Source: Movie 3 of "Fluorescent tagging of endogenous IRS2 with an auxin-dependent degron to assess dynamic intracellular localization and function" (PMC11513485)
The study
The authors used CRISPR/Cas9 to tag the endogenous signalling adaptor protein IRS2 at its N-terminus with an auxin-inducible degron, a 3x-FLAG tag and the green fluorescent protein mNeon-green, in human triple-negative breast carcinoma cell lines, to study IRS2 expression, localization and function in living cells.

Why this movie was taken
It is part of the tests of what controls where IRS2 sits in the cell. Live MDA-MB-231 knock-in cells in complete culture medium were treated with leptomycin B (20 nM), an inhibitor of CRM1-dependent nuclear export. Green (pseudocolour) is mNeon-green-tagged endogenous IRS2; no separate nuclear or membrane marker is described. Single panel, confocal microscope, 20× objective, 37 °C. Imaging covered 8 h; the frame interval for this movie is not clearly stated and no clock is printed. Scale bar 10 µm. The file has no treatment label; identification rests on its number and the text.

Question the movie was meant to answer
Does the distribution of tagged IRS2 between nucleus and cytoplasm of individual cells change over time when nuclear export is inhibited, and if so how?

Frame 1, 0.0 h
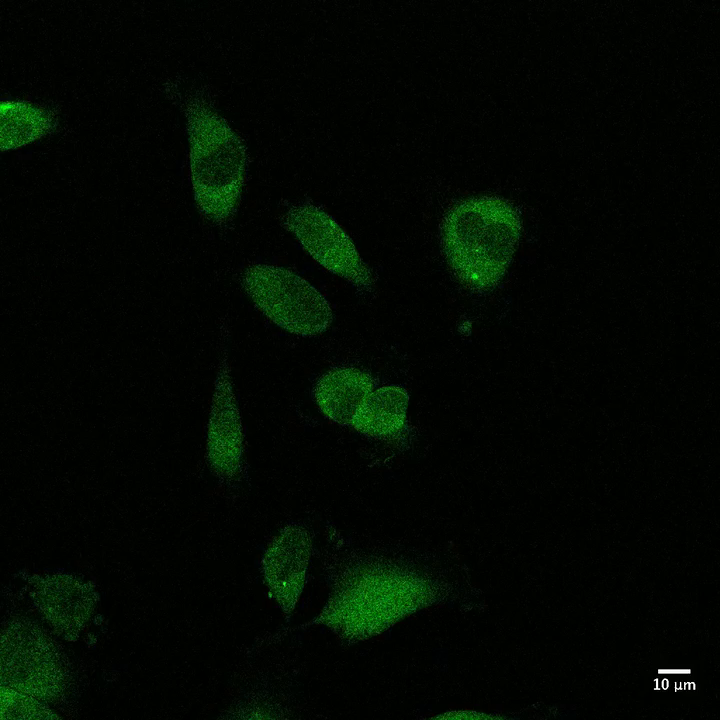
IRS2 is a cytoplasmic adaptor. Activated insulin and IGF-1 receptors phosphorylate it on tyrosines, and it then recruits PI3K and other effectors, supporting metabolism, survival and invasion in breast carcinoma cells. Tagged IRS2 is far too large to diffuse freely through nuclear pores, so any nuclear pool should depend on carrier-mediated import, balanced by export. Leptomycin B covalently disables CRM1, the exportin that carries cargoes with leucine-rich export signals. If IRS2 shuttles through CRM1, blocking exit while import continues should make it build up in nuclei; if it rarely enters, or leaves another way, little should change.

At this first time point, IRS2 is mainly cytoplasmic wherever a nucleus can be made out. The elongated cell near the top and the large rounded cell to its right have nuclei clearly dimmer than the surrounding cytoplasm, the latter nucleus apparently lobed or double. The touching pair shows weaker contrast, and several spindle-shaped or spread cells look nearly even, either because their nuclei already hold IRS2 or because the optical section blends nucleus with cytoplasm. A few cells contain bright puncta, possibly vesicles or aggregates. Expression varies between cells, so each is best compared with itself; time since drug addition is unknown.

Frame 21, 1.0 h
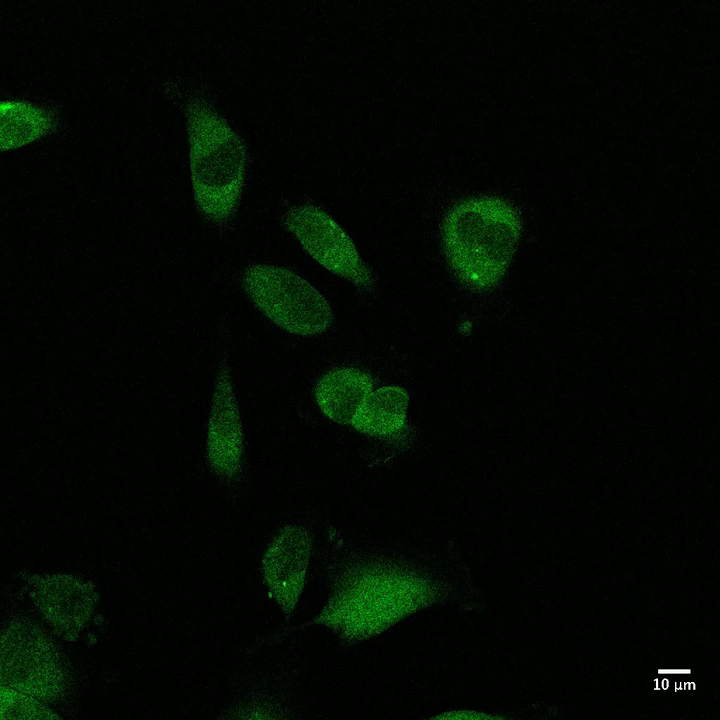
IRS2 has not visibly redistributed: nuclei that were dimmer than their cytoplasm remain so, most clearly in the elongated cell and the large rounded cell with the lobed or double nucleus. The touching pair also keeps its weaker nuclear contrast, with a thin rim of cytoplasmic IRS2 around one nucleus.

The cells have not moved or changed shape either, and even the puncta stay in place. Such stillness is unexpected over a true hour, because MDA-MB-231 cells are usually motile and vesicles normally shift within minutes. These frames are therefore probably one acquired time point held in the movie, or span much less time than their labels suggest. The lack of nuclear accumulation so far cannot count against CRM1-dependent shuttling; it only repeats the starting state.

One refinement: the oval cell near the centre is not quite even, since a faintly dimmer area, probably its nucleus, can be made out.

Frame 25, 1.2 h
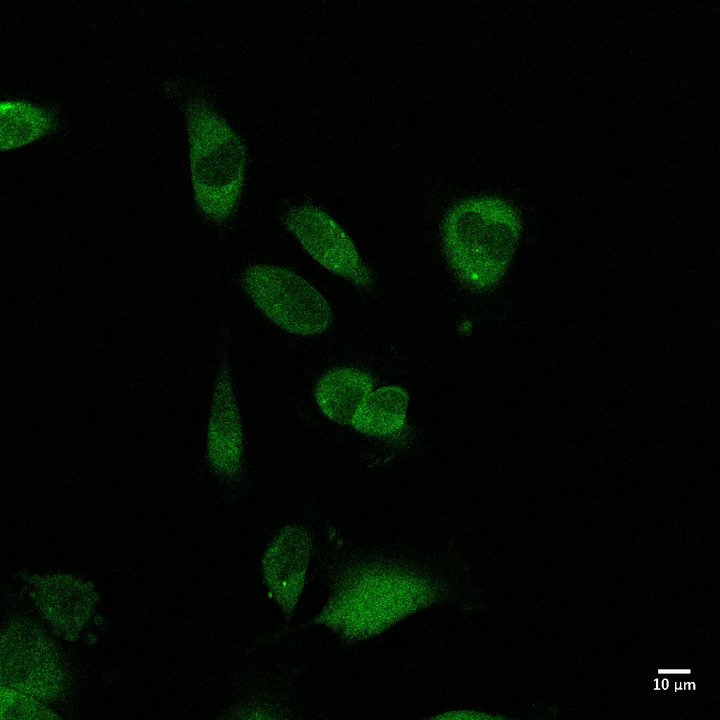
IRS2 shows no visible redistribution over this interval. The nuclei of the elongated cell and of the large rounded cell stay dimmer than their cytoplasm, the touching pair keeps its cytoplasmic rims, and the oval cell keeps its faintly dimmer interior. The cells also hold exactly the same outlines, and the puncta sit in the same places.

Living cells with active membrane traffic would be expected to show at least small shifts in vesicles or cell edges over ten minutes or so. This strengthens the view that a single acquired time point is still being held. The frames therefore do not yet test whether CRM1 inhibition traps IRS2 in the nucleus: they give neither an import rate nor evidence that import is absent. The dim nuclei remain the baseline against which any later nuclear rise should be judged, cell by cell.

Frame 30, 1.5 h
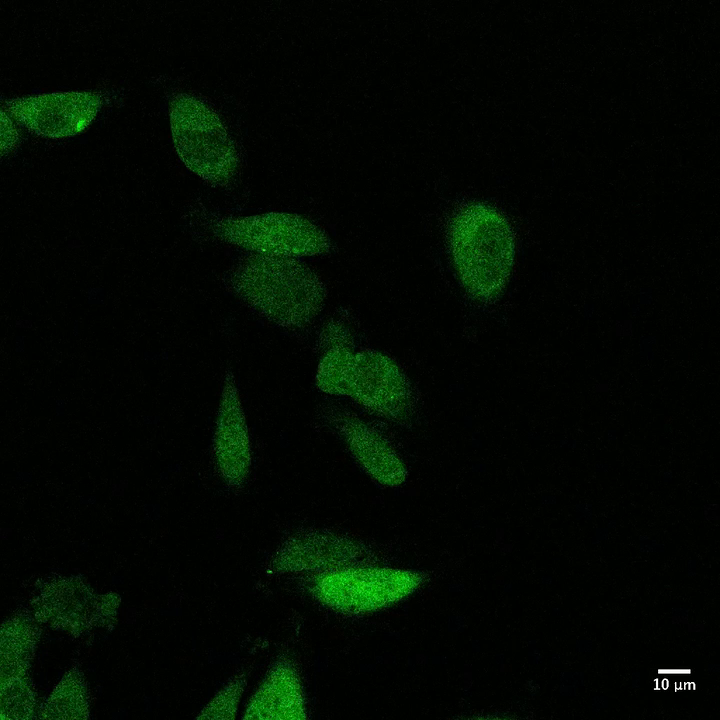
IRS2 is now more evenly shared between nucleus and cytoplasm in several cells, the first change in the direction expected if import continues while CRM1 is blocked. In the elongated upper cell the nuclear level rises from about half to about three quarters of the cytoplasmic level, because the nucleus brightens as well as the cytoplasm staying steady or dimming; it still shows as a dim band. The large rounded cell changes more modestly, from about 0.6 to 0.75, with its nucleus still clearly outlined. The touching pair's rims have largely blended in, though the right-hand cell keeps a faintly dimmer rounded area, probably its nucleus. No nucleus is clearly brighter than its cytoplasm.

The cell at the upper left edge has a plainly dimmer nucleus and, separate from it near the cell margin, a compact bright body about 4.5 by 2 µm. IRS2 can therefore gather in a dense body outside the nucleus, so later bright patches need not all be nuclear.

The cells have also moved and reshaped, so a changed optical section could account for part of the lost contrast. The bright spread cell's compaction probably concentrates its signal, rather than reporting much new IRS2 synthesis: its area falls by about a quarter while its summed signal rises by less than a fifth.

All of this happens in one step, confirming that the earlier stillness was a held time point. The rounded cell's nucleus now looks single, favouring lobed over double.

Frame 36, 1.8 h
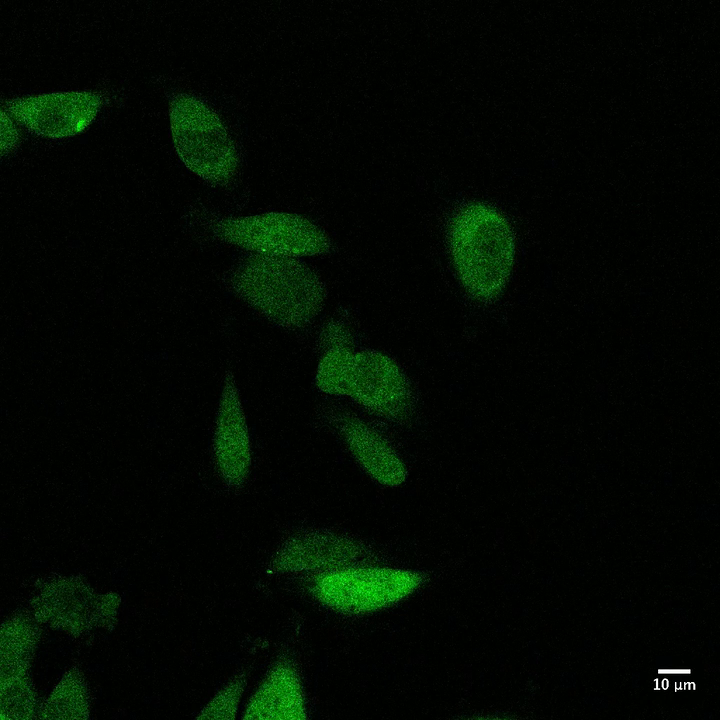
IRS2 shows no further redistribution over this interval. The large rounded cell still has an outlined nucleus dimmer than its cytoplasm, the elongated upper cell keeps its dim band, and the cell at the upper left edge keeps its dimmer nucleus and the compact bright body beside it. Cell outlines and puncta are also unchanged, so this is probably the second acquired time point being held, as the first was. The stillness should not be read as nuclear import reaching a plateau under CRM1 block.

The partial evening-out of IRS2 seen at 1.5 h therefore rests on a single step between two acquired states, which gives a direction but no rate. It also cannot yet be separated from a change in optical section.

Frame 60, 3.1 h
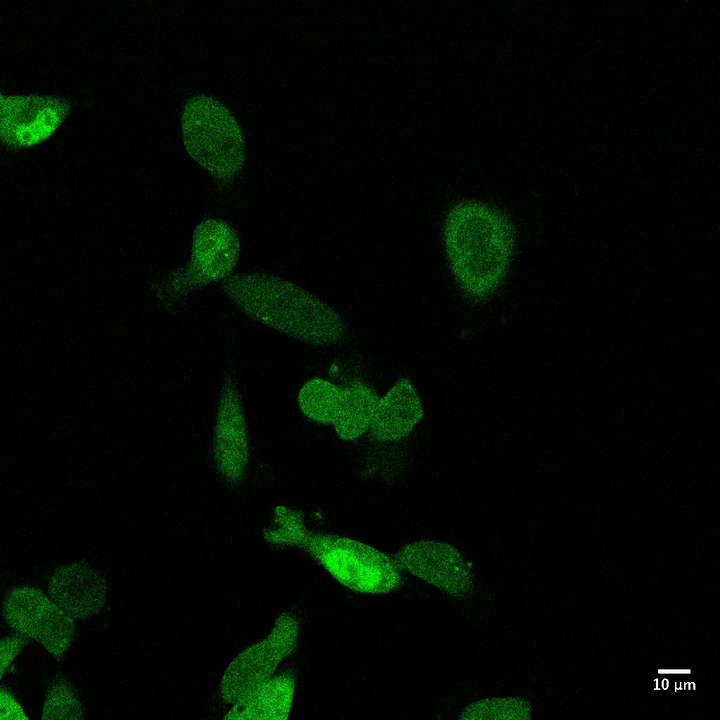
IRS2 now appears concentrated in the nucleus of some cells, the first accumulation that clearly exceeds cytoplasmic levels. In the brightest cell, low in the group, an oval interior stands at nearly twice the surrounding cytoplasm and contains darker patches, probably nucleoli that exclude IRS2. A small rounded cell with a trailing process, below the elongated upper cell, also has an interior about 1.7 times brighter than the rest of it. These fit continued import with CRM1-dependent exit blocked, although without a nuclear marker the compartment is inferred.

The cell at the upper left edge now holds a bright region about 15 by 8 µm with two rounded dark gaps. Its size and nucleolus-like gaps suit a nucleus, but the same cell, if identity holds, previously had a dim nucleus and a separate compact bright body, so enlargement of that body is an alternative.

The response varies between cells. The nucleus of the elongated upper cell has nearly reached its cytoplasmic level. The large rounded cell still has a visibly dimmer nucleus, at about 0.8 of its cytoplasm, no lower than in the previous state; the outline is easy to see mainly because a complete cytoplasmic ring surrounds it. Cells may differ in import activity or in cytoplasmic anchoring of IRS2.

The cells remain motile: the brightest one now extends a lobed process, so toxicity has not stopped movement.

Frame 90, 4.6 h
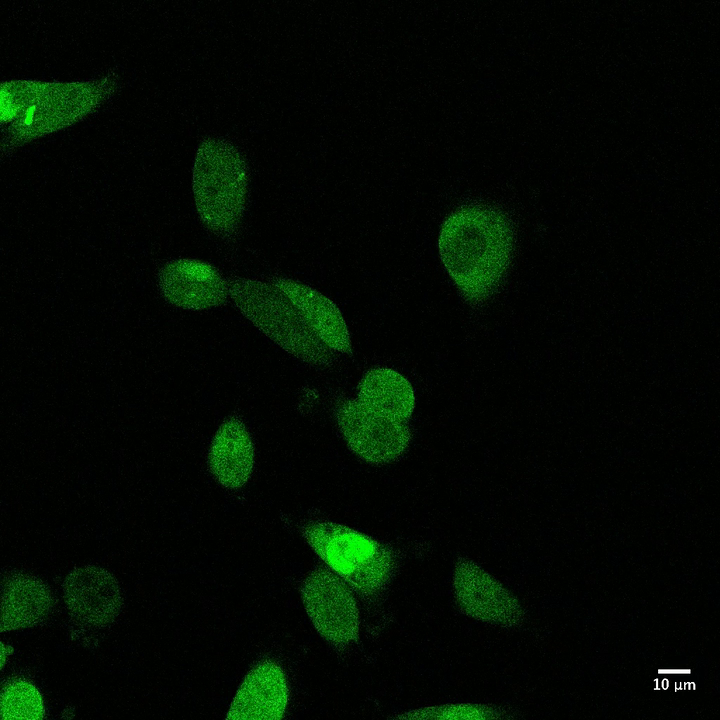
IRS2 is now more sharply concentrated in the nucleus of the brightest cell: a compact, rounded interior with small dark spots, probably nucleoli, stands at least twice as bright as its cytoplasm. This second successive state with nuclear excess supports continued import with CRM1-dependent exit blocked. The cell has also retracted its lobed process and rounded up, so shape and optical section may exaggerate the gain.

Other cells have joined it. The oval cell left of the central group, probably the small tailed cell seen before, has a distinct bright oval against one side at about twice the level of the rest of the cell. A cell at the lower edge, only partly in view, also has a bright interior. The upper oval cell and the spindle-shaped cell, now rounded, are nearly even but contain small dark spots. If these are nucleoli, their nuclei are in section and hold IRS2 near or slightly above cytoplasmic levels.

The large rounded cell still keeps a clearly dimmer nucleus, so CRM1 export alone probably does not keep IRS2 out there; limited import or cytoplasmic anchoring could. The edge cell's bright body cannot be assigned to a compartment, and its rod, about 7 by 3 µm, is too narrow for an ordinary interphase nucleus.

Average IRS2 signal across the labelled cells is also more than a third higher than at the start, so abundance or focus may be changing as well as distribution. The cells stayed static until this step and then changed together, which suggests acquisitions roughly 1.5 h apart by the labels; the true spacing is not stated.

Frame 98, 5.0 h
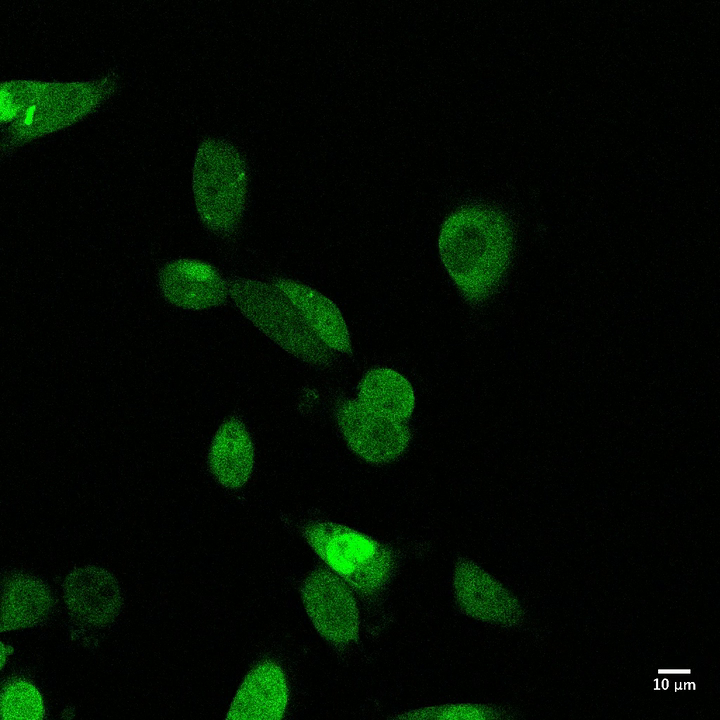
IRS2 shows no visible redistribution over this interval. The brightest cell keeps its nuclear excess and the large rounded cell its dimmer nucleus, while outlines and puncta stay in place in all the cells. This is probably again one acquired state held in the movie, so the stillness does not show that nuclear import has finished or come into balance under CRM1 block.

The held state still shows how unevenly the cells respond. In the touching pair, the lower cell contains a faintly dimmer rounded area, probably its nucleus, whereas the upper one is nearly even, so even adjacent cells may differ in how much IRS2 enters the nucleus or is anchored outside it. A difference in optical section could also explain this.

One caution on the nucleolus reading: the brightest cell also has dark spots in its cytoplasm, probably vacuoles or other organelles that exclude IRS2. Dark spots alone therefore cannot identify a nucleus in the evenly labelled cells.

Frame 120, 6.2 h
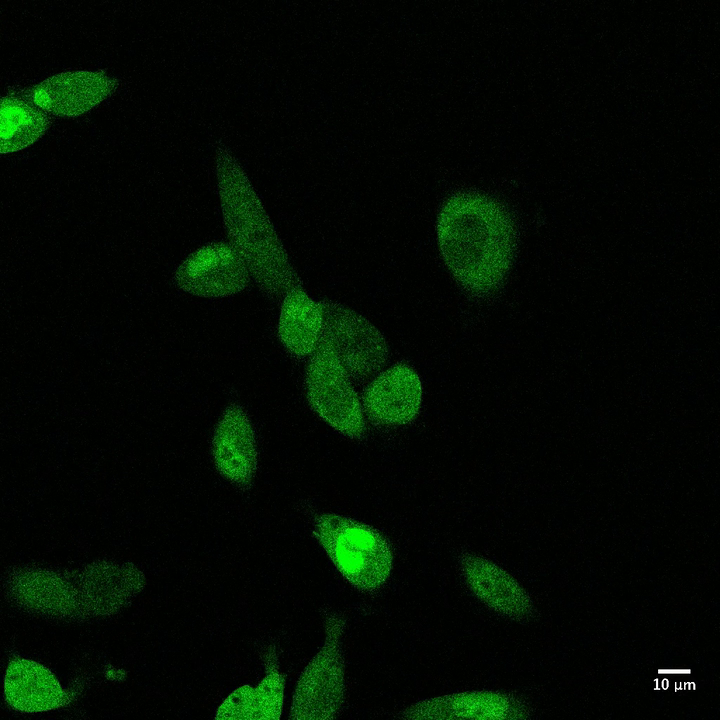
IRS2 nuclear excess now strengthens in several cells, supporting continued import while CRM1-dependent exit is blocked. In the oval cell left of the central group, the bright region against one side is larger and slightly further above the rest of the cell, now a little over twice its level. The cell at the lower edge has come further into view and shows a bright oval interior. The former spindle-shaped cell, nearly even before, now has a bright oval around two dark spots, probably nucleoli, which makes it one of the clearer conversions. The upper left edge cell, now rounded and distinct from its neighbour, has a lobed bright interior more than 10 µm across, making a nuclear location more plausible there.

The brightest cell keeps its excess, now split by a darker cleft that could be a nuclear fold or nucleoli. The large rounded cell still holds a dimmer nucleus, so the response remains cell-specific.

The touching pair has apparently separated as neighbours elongated and regrouped. Motility therefore persists, but identities within the cluster are uncertain, and changed optical sections may contribute to the contrast.

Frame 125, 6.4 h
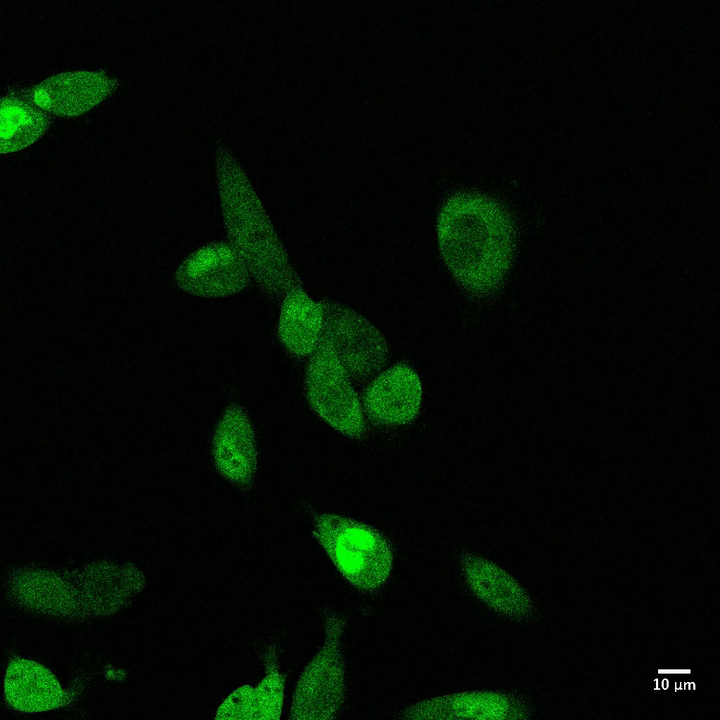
IRS2 shows no visible redistribution over this interval. The brightest cell keeps its cleft nuclear excess and the large rounded cell its dimmer nucleus, while outlines and puncta stay fixed in every cell. This is probably the same acquired state still being held, so the stillness says nothing about whether import has slowed or reached balance under CRM1 block.

The held state does allow a check on which bright regions could be nuclei. Those in the brightest cell and the left oval cell are roughly 10 µm or more long, a plausible nuclear size, although a dark line divides the oval cell's region, so a folded nucleus or a perinuclear accumulation both remain possible. The elongated cell at the upper left has a bright spot at one end only about 5 µm across, probably too small for a whole nucleus. IRS2 may therefore also collect in compact non-nuclear bodies, so not every bright patch should count as export trapping.

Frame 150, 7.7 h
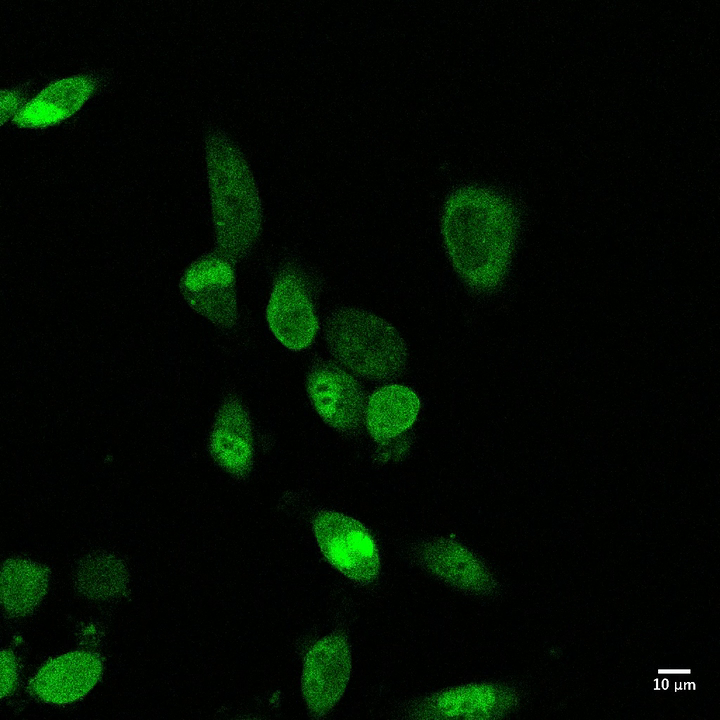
IRS2 nuclear excess now reaches another cell, as expected if import continues while CRM1-dependent exit is blocked. The middle cell of the central cluster, probably the one that was nearly even at 6.4 h, contains a bright oval about 14 by 8 µm, twice the level of the rest of the cell and enclosing two well-defined dark bodies, probably nucleoli, which makes a nuclear location more convincing. The left oval cell's bright region now stands about 2.5 times above the rest of the cell, partly because the rest has dimmed, as redistribution would predict. The former spindle-shaped cell's bright oval has likewise reached about twice its surroundings. The brightest cell keeps its two-lobed excess.

Trapping is still not uniform. The large rounded cell retains a dimmer nucleus edged by cytoplasmic IRS2, and two cluster cells stay nearly even or slightly dimmer inside, fitting limited import or cytoplasmic anchoring. Cells have again moved and rotated, so a new optical section may have revealed some nuclei.

If the upper left elongated cell is the same one, its bright region has grown from about 6 to 15 µm and is now nucleus-sized. The smaller spot at 6.2 h may then have been a nucleus cut near its edge. That cannot explain the compact body seen beside a dim nucleus at 1.5 h, so dense non-nuclear accumulations remain possible.

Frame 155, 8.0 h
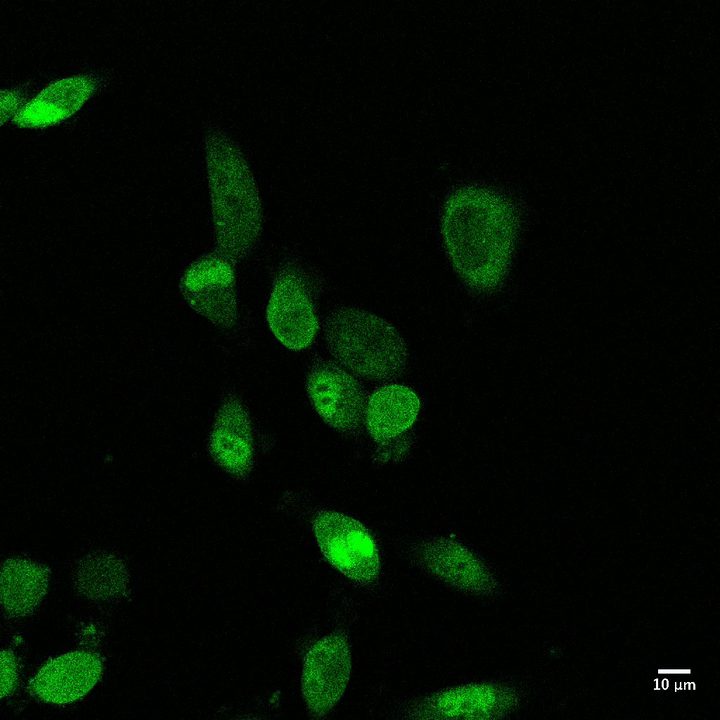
IRS2 shows no visible redistribution over this last interval: nuclear excess, dimmer nuclei, cell outlines and puncta all persist unchanged, probably because the sixth acquired state is being held. This stillness gives no evidence that import and export have reached balance.

Across the acquired states, IRS2 shifts toward the nucleus in a subset of cells, most convincingly the brightest cell, the former spindle-shaped cell and the central-cluster cell with two probable nucleoli. The large rounded cell still keeps more IRS2 in its cytoplasm than its nucleus, though its nuclear level has risen from about 0.6 to 0.75 of the cytoplasmic one. A course of hours is not unusual for a large cargo: in HeLa cells at the same leptomycin B dose, tagged RanGAP1 reached at least nuclear-cytoplasmic equality in about two thirds of cells by 2 h and was almost wholly nuclear by 8 h [PMC4624696]. IRS2's response here is less complete, probably because import is limited or part of it is anchored in the cytoplasm.

The movie is compatible with CRM1-dependent export of some IRS2 but does not establish it. Another movie of the same study, whose treatment is not labelled, shows a similar rise: one cell's nucleus goes from clearly dimmer than its cytoplasm to about 1.2 times brighter, around two nucleoli-like dark spots. If that culture had no inhibitor, nuclear entry during imaging would not be specific to the drug. Without a confirmed untreated comparison or nuclear marker, indirect effects and changing optical sections also remain possible.

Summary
IRS2 carries signals from activated insulin and IGF-1 receptors to effectors such as PI3K. Tagged IRS2 is too large to diffuse freely through nuclear pores, so any nuclear pool reflects carrier-mediated import balanced against export. Leptomycin B disables the exportin CRM1, so IRS2 that normally leaves by this route should build up in nuclei.

At 0 h, IRS2 was mainly cytoplasmic wherever a nucleus was clear, though several cells looked nearly even. At 1.5 h some nuclei contrasted less with their cytoplasm; in the elongated upper cell the nuclear level rose from about half to three quarters of the cytoplasmic one. A probable nuclear excess appeared in the brightest cell and a small tailed cell at 3.1 h. By 4.6 h it was sharper and also visible in the left oval cell and a lower-edge cell. The former spindle-shaped cell joined by 6.2 h and a central-cluster cell by 7.7 h; these persisted at 8.0 h. The large rounded cell kept a dimmer nucleus throughout, rising only from about 0.6 to 0.75 of its cytoplasm. The cells stayed motile. The movie contains only six acquired states, about 1.5 h apart by the labels, so the unchanged intervals between them do not show equilibrium. The true spacing is not stated.

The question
Yes for distribution, only partly for cause. IRS2 shifts from a mainly cytoplasmic or even distribution toward probable nuclear excess in a subset of cells over hours. The brightest cell (0, 3.1 and 4.6 h), the former spindle-shaped cell (3.1, 6.2 and 7.7 h) and the central-cluster cell enclosing two probable nucleoli (7.7 and 8.0 h) show it best, with bright regions about twice the level of their surroundings. Other cells stay nearly even, and the large rounded cell remains nucleus-dim at 8.0 h. This fits CRM1-dependent export of some IRS2, with limited or variable import. It does not prove it. Another movie of the study, with no treatment label, shows a similar nuclear rise in some cells while others stay nucleus-dim; if that culture was untreated, the shift is not specific to the drug. There is also no nuclear marker, the time of drug addition is unknown, and moving cells change optical section. Six states give a direction but no reliable rate.

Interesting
1. Nuclear accumulation differs between cells: the large rounded cell largely resists it while the brightest accumulates IRS2. Import, cytoplasmic anchoring, cell-cycle stage or expression could differ; the mean signal across labelled cells also rose by more than a third by 4.6 h, from more IRS2 or from focus. I am fairly confident of the variation, not its cause. Nuclear and cell-cycle reporters with z-stacks would test it, alongside a known CRM1 cargo and a vehicle control.

2. Some bright regions are probably not nuclei. At 1.5 h the upper left edge cell held a compact body about 4.5 µm long clearly outside its dim nucleus, and that edge group showed a 7 µm rod at 4.6 h and a compact spot at 6.2 h. IRS2 could collect in dense bodies, perhaps protein aggregates or a vesicle cluster. Confidence is moderate that such bodies exist, and low for their identity or for how many of the larger regions they explain; DNA, lamin, Golgi and aggresome markers would decide.

3. Nuclear IRS2 appears to avoid nucleoli, judging by two dark bodies in the central-cluster cell at 8.0 h and in the former spindle-shaped cell at 6.2 h. It may occupy the nucleoplasm without binding nucleolar components. In other cells, IRS1 but not IRS2 was found in direct contact with RNAs, including small nucleolar RNAs [PMC3941584], which would fit. Confidence is moderate, since the brightest cell also has cytoplasmic dark spots. Fibrillarin or nucleolin co-labelling would test this.

